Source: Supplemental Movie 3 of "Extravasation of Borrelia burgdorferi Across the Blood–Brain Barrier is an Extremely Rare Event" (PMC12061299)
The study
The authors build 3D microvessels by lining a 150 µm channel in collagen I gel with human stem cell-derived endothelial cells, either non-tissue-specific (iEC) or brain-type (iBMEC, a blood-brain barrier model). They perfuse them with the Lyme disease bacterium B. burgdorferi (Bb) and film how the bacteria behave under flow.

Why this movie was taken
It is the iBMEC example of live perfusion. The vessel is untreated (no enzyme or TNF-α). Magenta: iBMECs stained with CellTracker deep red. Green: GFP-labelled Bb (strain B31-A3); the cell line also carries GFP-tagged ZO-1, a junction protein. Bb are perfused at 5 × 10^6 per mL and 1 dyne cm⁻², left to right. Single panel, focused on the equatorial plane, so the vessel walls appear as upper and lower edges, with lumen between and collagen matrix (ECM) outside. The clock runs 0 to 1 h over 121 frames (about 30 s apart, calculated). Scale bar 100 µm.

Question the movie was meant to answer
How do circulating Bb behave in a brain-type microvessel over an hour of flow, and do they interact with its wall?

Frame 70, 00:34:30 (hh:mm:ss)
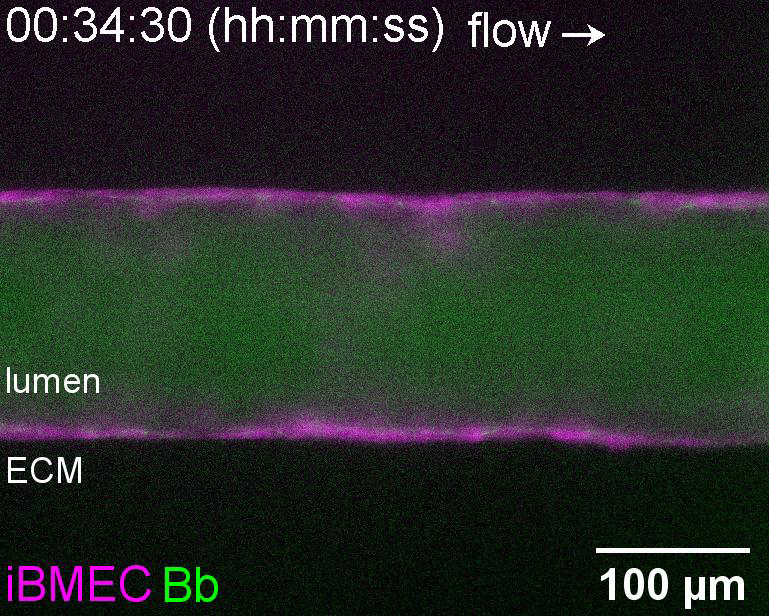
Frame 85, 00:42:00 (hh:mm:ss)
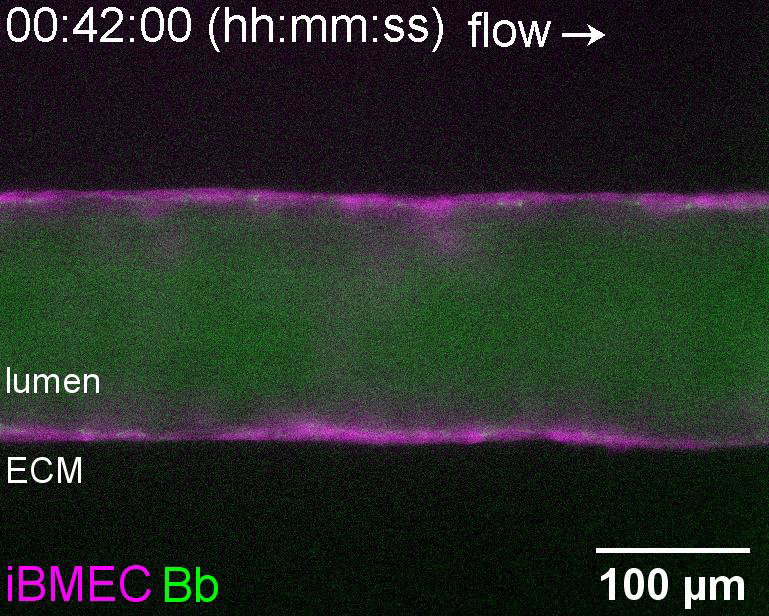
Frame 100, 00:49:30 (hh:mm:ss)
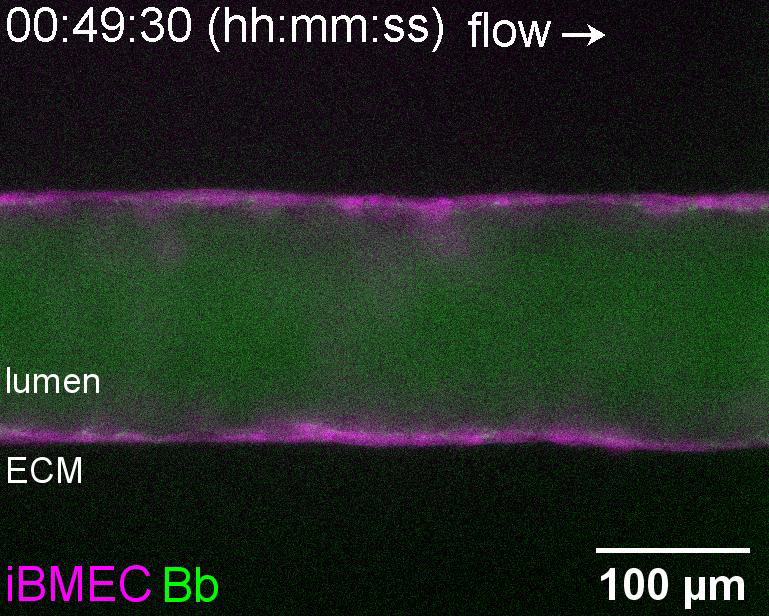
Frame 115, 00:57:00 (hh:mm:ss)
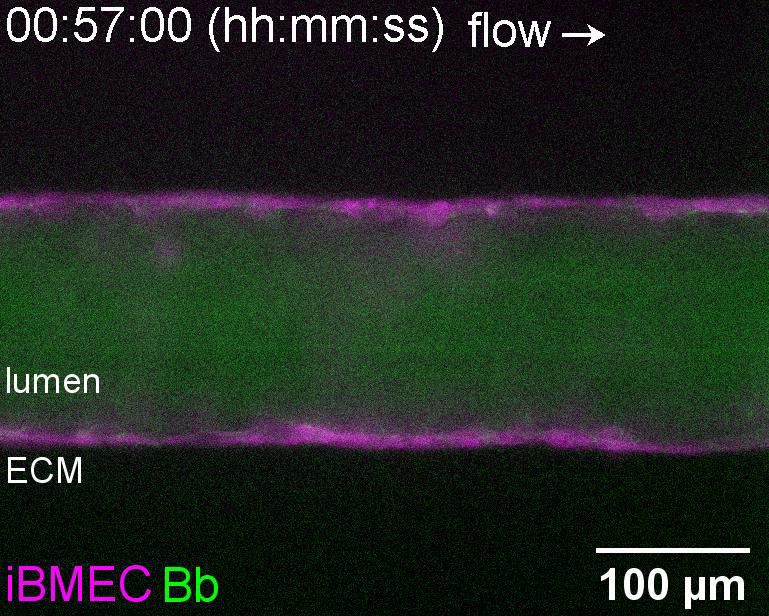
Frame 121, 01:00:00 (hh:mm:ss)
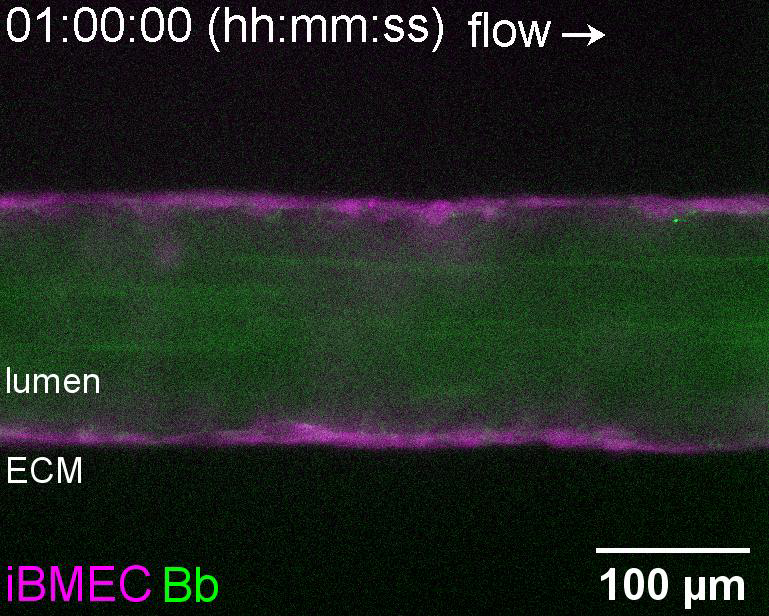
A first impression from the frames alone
A probable spirochete arrests at a junction-like site and its bright part shifts upstream. Seen: a sharp GFP point is present at 59:00 and 59:30, and at 1:00:00 it lies about 8 µm upstream with a short tail trailing downstream. It is the only point that arrives suddenly on an in-focus wall and lasts across frames. Known: stationary B. burgdorferi adhesions in mouse venules favour endothelial junctions. Inference: drag alone would push a loose particle downstream, so an upstream shift suggests crawling, wriggling around a bond, or a pivoting body whose ends come into focus in turn. This is the closest the movie comes to lasting wall interaction in an untreated brain-type vessel.

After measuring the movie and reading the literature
One Lyme bacterium, probably tethered, shifts on wall
In the last minute of the film, one object, probably a Lyme bacterium stuck to the wall of the brain-type vessel, moves its brightest part about 7 µm upstream, which is less than its visible length and is matched by the shape changes of stuck bacteria in the same authors' other films.

One caution first: this is one event in three frames, and the tests that would settle its cause (faster or 3D imaging, separate labels, non-motile strains, later frames) cannot be run on this file.

The reader saw something real. In the last three frames a sharp green body appears on the luminal side of the upper wall, about twice as bright as anything at that place in frames 115-118. A search of both walls found no comparable event in the other 118 frames. After registration its brightest point lies about 7 µm upstream in the last frame.

The motion looks ordinary. At 59:00 the body is bright downstream with a weak upstream part; at 1:00:00 it is the reverse. The footprints overlap, and their centre moves only 2-5 µm upstream, depending on frame pair and threshold. A flexible body tethered to the wall, flexing through a thin focal plane, would look like this. That it is a bacterium, the same one throughout, and tethered is inferred: no helix is resolved. Crawling, two successive bacteria or debris are less likely but not excluded.

The authors' films of non-brain vessels offer two usable comparisons, one bacterium each. In S6 the peak moved upstream by 5 µm or more in 4 of 53 half-minute comparisons (largest 7.9 µm), while the body's centre moved at most 3.8 µm upstream. Downstream jumps were commoner (10 of 53). In S8 the largest one-minute upstream jump was 6.9 µm, during visible refolding. S1 proved ambiguous and is not counted.

The junction claim is unsupported. The body is about 7 µm from the nearest-looking green point on arrival and further away later, lying against a bulging cell. Such points are dense enough that about 60% of positions would be as close axially. One event cannot show a preference.

Streaks return and lumen haze falls around frames 115-121, so flow may have changed, and the paper reports more adhesion at lower shear. My streak-length measure failed, so this is only a suggestion.

The paper plots 19 transient adhesions in brain-type vessels (Fig 2d) and excludes bacteria still attached when imaging ends (Fig S6), a rule that would leave this one out. Moriarty and colleagues in 2008 described stationary spirochetes with a mobile, gyrating end, mostly at junctions, and movement against flow in capillaries and where flow is reduced. What is left is one probable example on a brain-type vessel, and a caution that 30 s frames cannot separate crawling from flexing.

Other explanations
1. Upstream crawling (0.08). For: footprint centre moves 2-5 µm upstream. Against: less than a body length, footprints overlap, one step, and S6 gives centre steps up to 3.8 µm without net upstream travel.
2. Two different bacteria, in frames 119-120 and in frame 121 (0.1). For: 30 s gaps, haze and streaks changed in these minutes. Against: no comparable event in 118 earlier frames. Not excluded.
3. Debris or GFP-ZO-1 fragment (0.08). For: same colour, no helix. Against: brighter than wall points, sudden, changes shape.
4. Flow slowing or reversing swings a tethered body (0.04 as sole cause, possible contributor). For: streak signal rises in frames 115-121 and lumen haze falls from about 67 to 61. Against: streaks show no direction; my streak-length measure failed.
5. Drift or compression as the cause: excluded for drift by registration. Focus change is part of the best explanation.
Junction arrest: unsupported. Six green points span about 137 px; by my estimate about 60% of positions lie as close axially as the frame-119 spot.

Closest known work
Nearest: PMC2408724 (opened, selected passages; Moriarty 2008, mouse skin). Same: stationary adhesions have one more mobile end, sometimes probing in a way more like active gyration than passive rearrangement by flow; most are at junctions; Bb move with and against flow in capillaries and in several directions when flow is reduced. Differs: mouse, dermal. Left as new: only that one such probable event occurs on a human iBMEC vessel, and the source already counts 19 iBMEC adhesions.
PMC12061299 (source, opened).
PMC2542414 (opened, passages): stationary adhesions 1% of interactions, chiefly at junctions.
PMC4686178, PMC10434219 (opened, passages): vascular adhesion and escape; nothing closer.
PMC11792520 (abstract only): entry across the cell surface rather than at junctions.
PMC7419657 (abstract only): Leptospira crawling on cells.

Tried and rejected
Registration to top wall, bottom wall and green points: shift stayed.
Whole-movie search: no match.
Streak-length and autocorrelation measures of flow: rejected, hits dominated by the lower wall, autocorrelation unstable. No flow speed claimed.
S1 as a control: withdrawn. Its wall-associated body is clear in frames 117-118 (peak 8-9 µm upstream between them) but fades to amplitude 29-34 in frames 119-120, so continuity is uncertain.
First S6 track (4 of 58 and 7 of 86) was replaced by a background-subtracted one (4 of 53 and 6 of 82); the result held.
My earlier statement that the footprint moves 3-4 µm was widened to 2-5 µm, depending on frame pair and threshold.

